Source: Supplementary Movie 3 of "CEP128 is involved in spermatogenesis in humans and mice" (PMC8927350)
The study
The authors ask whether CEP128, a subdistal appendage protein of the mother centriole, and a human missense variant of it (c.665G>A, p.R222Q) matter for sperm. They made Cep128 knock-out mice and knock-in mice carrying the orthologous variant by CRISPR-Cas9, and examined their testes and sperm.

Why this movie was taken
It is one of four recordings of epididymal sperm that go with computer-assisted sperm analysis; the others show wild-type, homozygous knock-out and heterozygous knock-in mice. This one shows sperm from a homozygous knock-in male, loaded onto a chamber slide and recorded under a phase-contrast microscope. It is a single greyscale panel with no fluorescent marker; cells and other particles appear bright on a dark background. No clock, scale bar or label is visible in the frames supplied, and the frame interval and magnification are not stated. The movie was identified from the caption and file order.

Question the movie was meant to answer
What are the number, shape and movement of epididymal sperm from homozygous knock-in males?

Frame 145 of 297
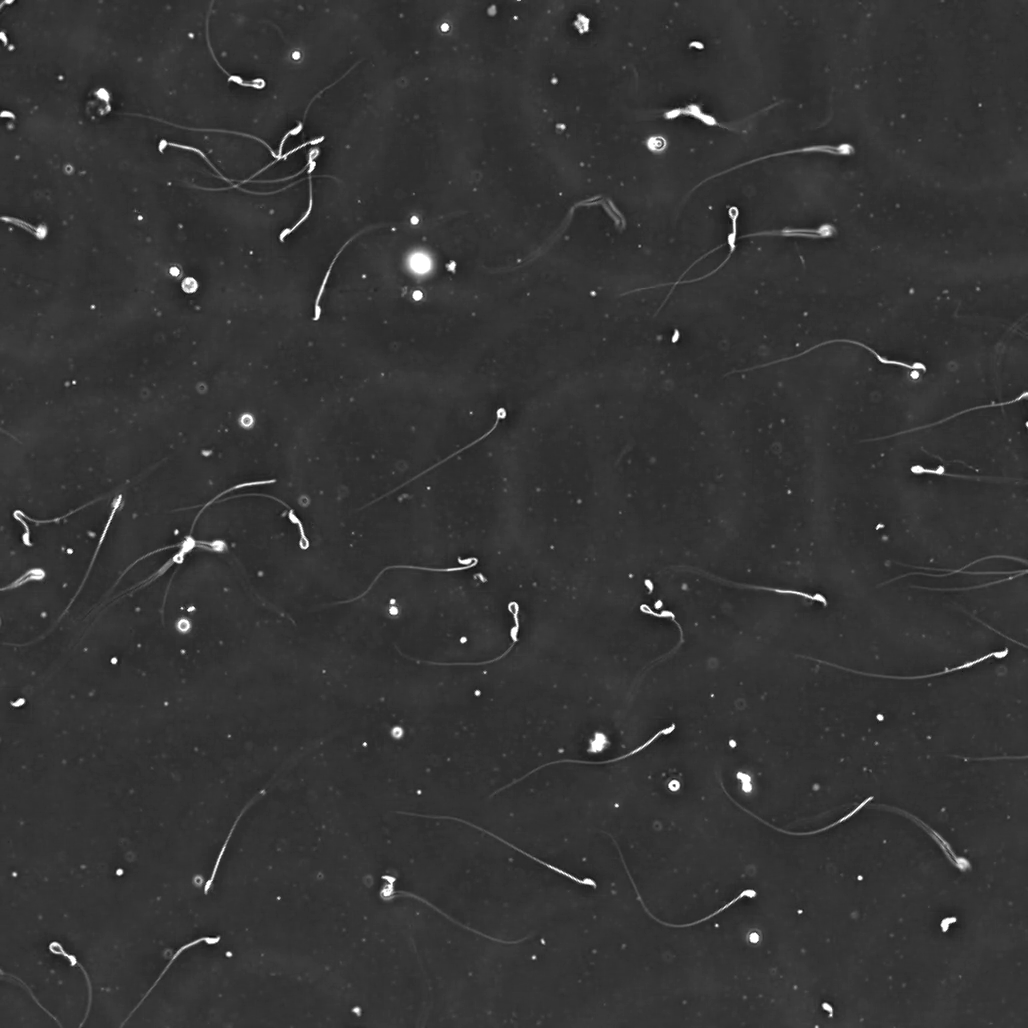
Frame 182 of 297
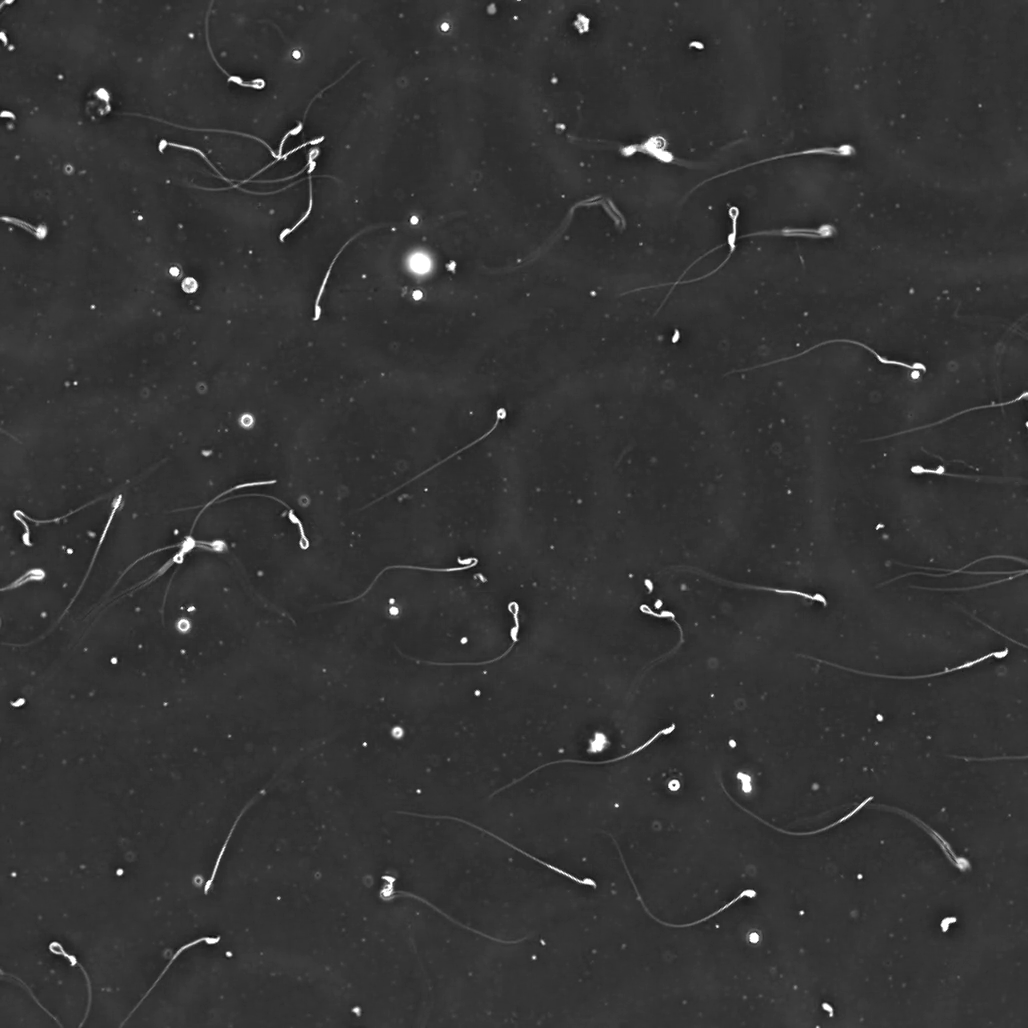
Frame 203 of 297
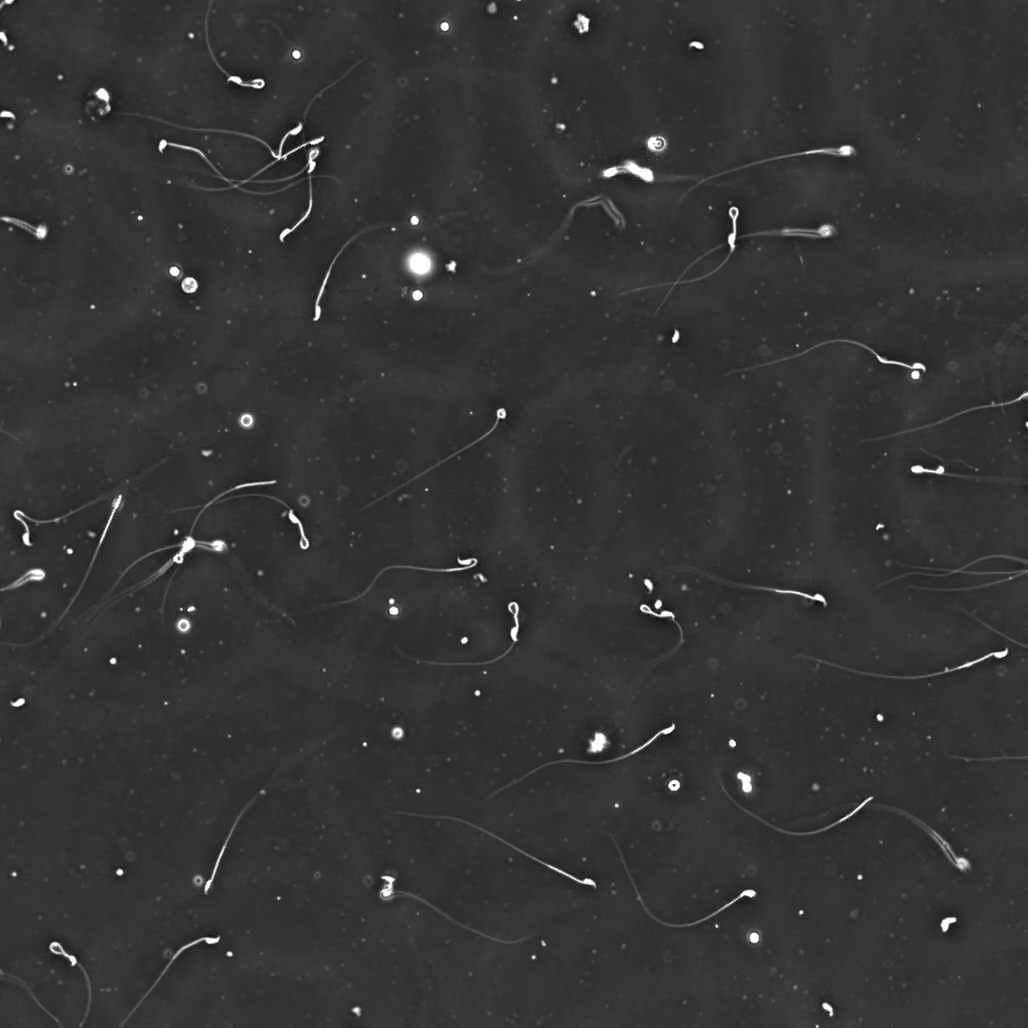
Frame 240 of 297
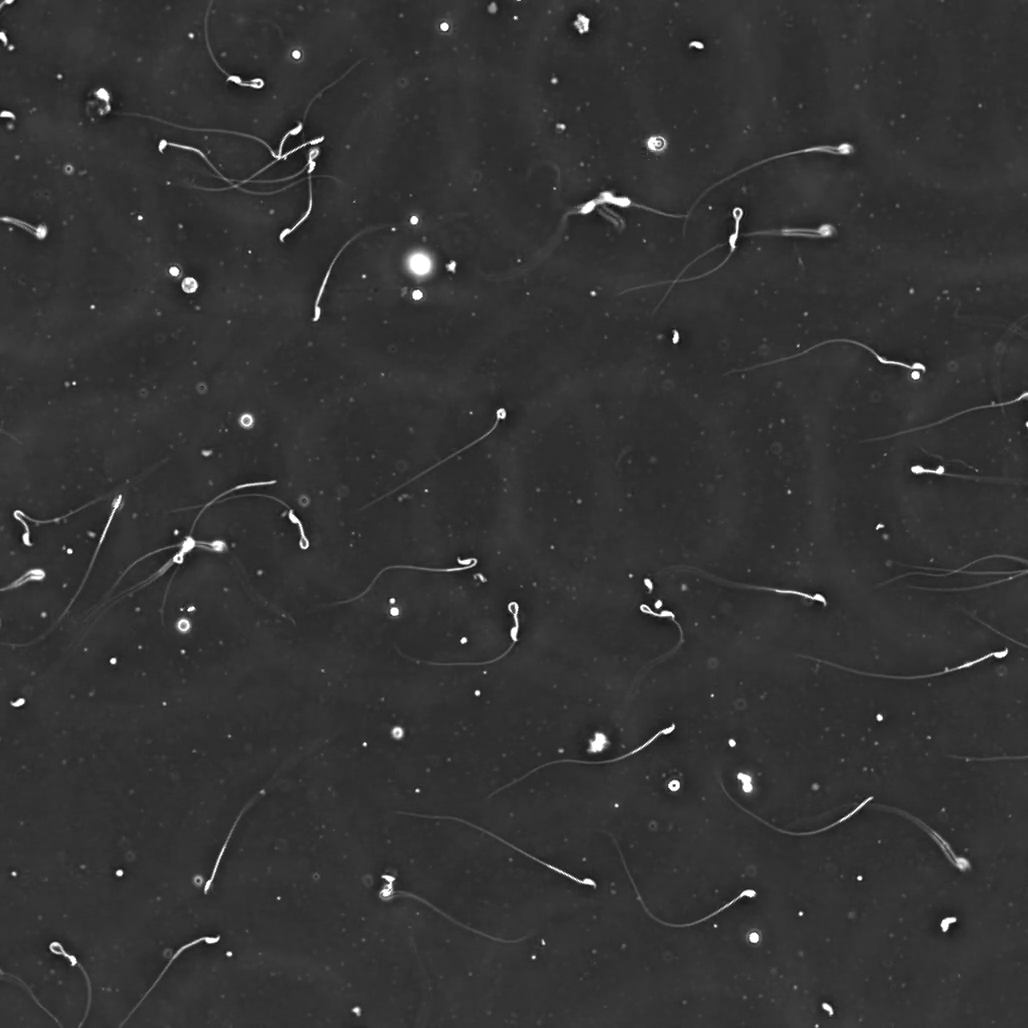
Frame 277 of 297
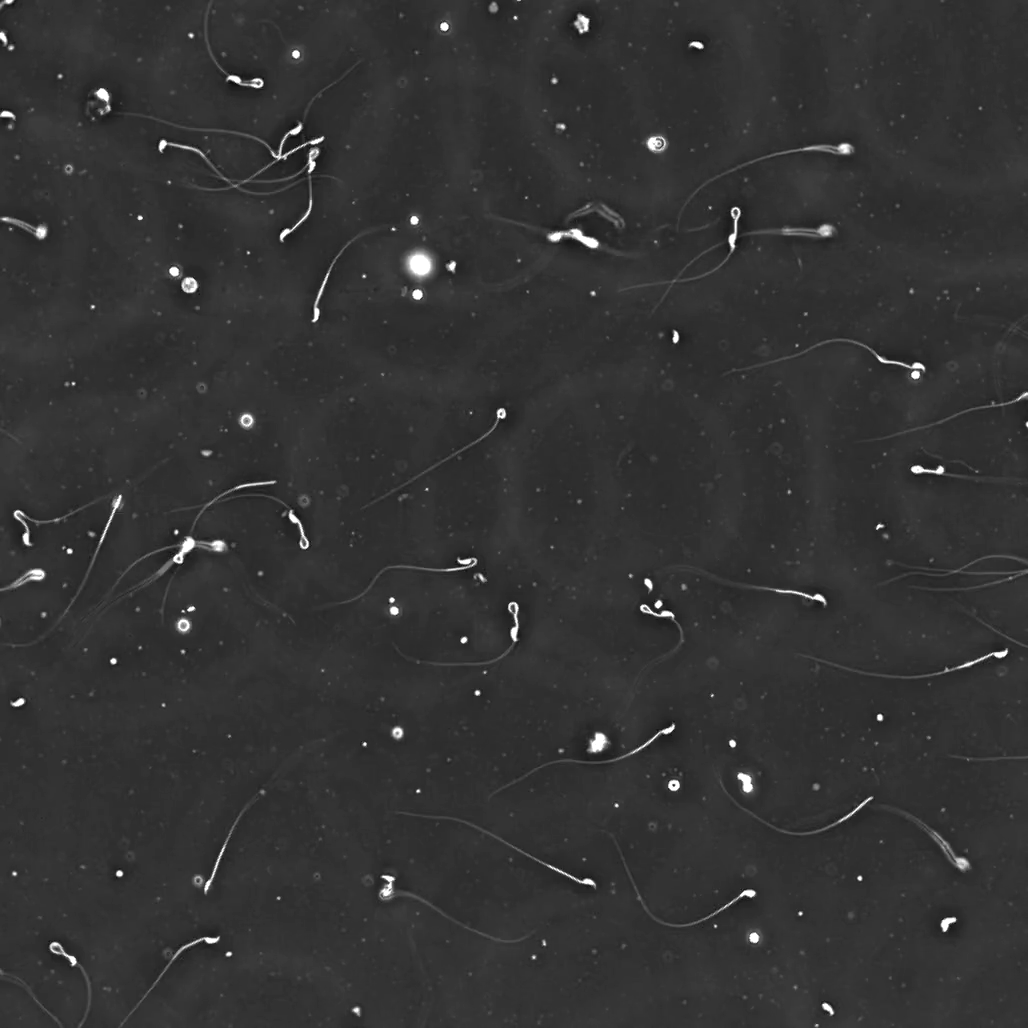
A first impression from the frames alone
The motile pair may be two extended sperm bound antiparallel along their midpieces, with no fold needed. Seen: the front is only slightly longer than one head plus midpiece, is brighter than other midpieces, has bright lobes toward both ends, and sends a flagellum out of each end. The notes report that its leading arm separates into two strands near frame 200. The notes infer two hairpins because head-to-head sperm would be longer. Two hairpins placed end to end, each folded at the end of the midpiece, should also be about two midpieces long. Two unfolded sperm lying side by side in opposite directions would give the observed length, double brightness, lobes at both ends and opposed tails. If so, the mover is no evidence that folded sperm can beat; it would show two unfolded sperm beating while adhering along their sides. Inference from geometry; heads are not resolved.

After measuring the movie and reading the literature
Joined swimming sperm: folded or unfolded remains unresolved
The one swimmer seen in this mutant sperm movie is a stiff, three-lobed body with a beating tail at each end, and the pixels cannot decide whether it is two straight sperm lying side by side in opposite directions or two hairpin-folded sperm overlapping at their folds.

The deciding test, finding the two nuclei or a fold loop, cannot be run on this saturated, unstained recording. The indirect tests disagree, and everything rests on one mover in one movie.

Almost every sperm in this knock-in field lies still, many folded into hairpins. One body swims. Is it two folded sperm or, as the first reader proposed, two straight sperm stuck side by side facing opposite ways?

The basic observation holds. A flagellum beats from each end. The body is about 50 px long, matching head plus midpiece of straight neighbours (50-54 px), with about twice a cell's bright area. Two strands show in the leading arm. But the description missed a feature. Averaging 90 aligned frames reveals three lobes: one at each end and a central dome off the axis. The body is also nearly rigid: its arms tilt together and the angle between them varies by only 5 degrees.

The dome, the double strand and the stiffness suit two hairpins with overlapping folds and heads outward. Mouse sperm lacking ODF4 are a published precedent: hairpins with a motionless midpiece and a motile principal piece. Composites of real hairpins fit slightly better than composites of straight sperm (276 against 314), and the best straight fit needed sharp kinks and an unseen strand. Two synthetic controls separated more than threefold, so this margin does not decide, and neither class fits the mover as well as the controls fit.

Tail length argues the other way. The right tail is 154-169 px in six of eight frames. Four clear hairpins have 111-134 px of free tail (a doubtful fifth has 152), while four straight sperm have principal pieces of about 145-160 px. That favours a right-hand partner not folded at the usual place, unless the hairpin is unusually short or tips fade in the still cells. The left tail does not discriminate.

Hairpins strictly end to end would be too long unless tilted or unusually short, so that criticism by the first reader is sound. Overlapping hairpins remain possible, and straight sperm do not by themselves explain the dome. I put overlapping hairpins at 45%, antiparallel straight sperm at 30%, and other arrangements at 25%.

I recognised no similar body in three other movies, on sampled frames. What I read and viewed of the paper reports hairpin bending and 2.87% motility, not this swimmer. Motile sperm pairs are known in other mammals. This mover should not be cited as evidence that folded knock-in sperm can beat, or that they cannot.

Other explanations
1. Two extended sperm antiparallel along their midpieces (the first reader's idea), about 30%. For: body length equals one head plus midpiece; area is about two cells; the right tail matches a full principal piece starting at the body's end. Against: predicts two end lobes and a fairly even middle, so the dome needs an extra item such as a droplet; the body hardly flexes (mutual adhesion could stiffen it: inference); slightly worse fit.
2. Mixed pair, one folded and one unfolded, about 12%. For: the long right tail and the lobed middle. Against: opposite tails would put both heads at the same end, leaving the thick right arm unexplained.
3. One abnormal cell with two flagella, about 8%. For: two flagella are all that is strictly seen; the Fig. 6a legend says 'hyperplasia of sperm flagella'. Against: the images there show single-tailed, hairpin or bent sperm, and the bright area suggests about two cells.
4. Something else, such as debris or a loose head forming the dome, about 5%.
Two hairpins strictly end to end without overlap would need 64 px or more if flat and as long as the seven measured; about 50 is seen. Tilt or unusually short hairpins would be needed to rescue this.

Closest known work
PMC9941515 (opened, read by keyword) is the nearest: Odf4-null mouse sperm have hairpin flagella with no midpiece motility but motile principal pieces, and swim backward. Same: hairpin mouse sperm, stiff folded region, beating free tail. Different: another gene, single cells. It already shows that folded sperm can beat. PMC7463926 (opened, read by keyword): two-sperm head-to-head agglutination in cattle with motility retained, citing sperm pairs in other mammals. Same: motile pairs. Different: joined by heads, so tails would not leave a body one midpiece long. PMC8927350 (source, opened): hairpin KI sperm, no pair found. Left as new at most: one apparent pair with tails at opposite ends of a body one midpiece long. No hit in five title-and-abstract searches described that, which is weak evidence of absence.

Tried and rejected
Single-frame enlargement at 190-209: shows two strands but saturation hides heads and folds. First composite fit: unequal template numbers and poor convergence; its best errors were 392 (hairpins), 463 (mixed) and 579 (extended). Repeated with more extended templates and synthetic controls. Mixed composites starting with outward heads put both tails on one side, so they are not evidence for a mixed pair. Tail traces ext743 (detours) and hp452 (tangle) were treated as unreliable; if either is right, the tail-length argument for an unfolded partner weakens. The faint double-lined chevron near (600,215) is a separate out-of-focus sperm, not a ghost of the mover: it was there before the mover arrived and changes shape only after the mover reaches it.

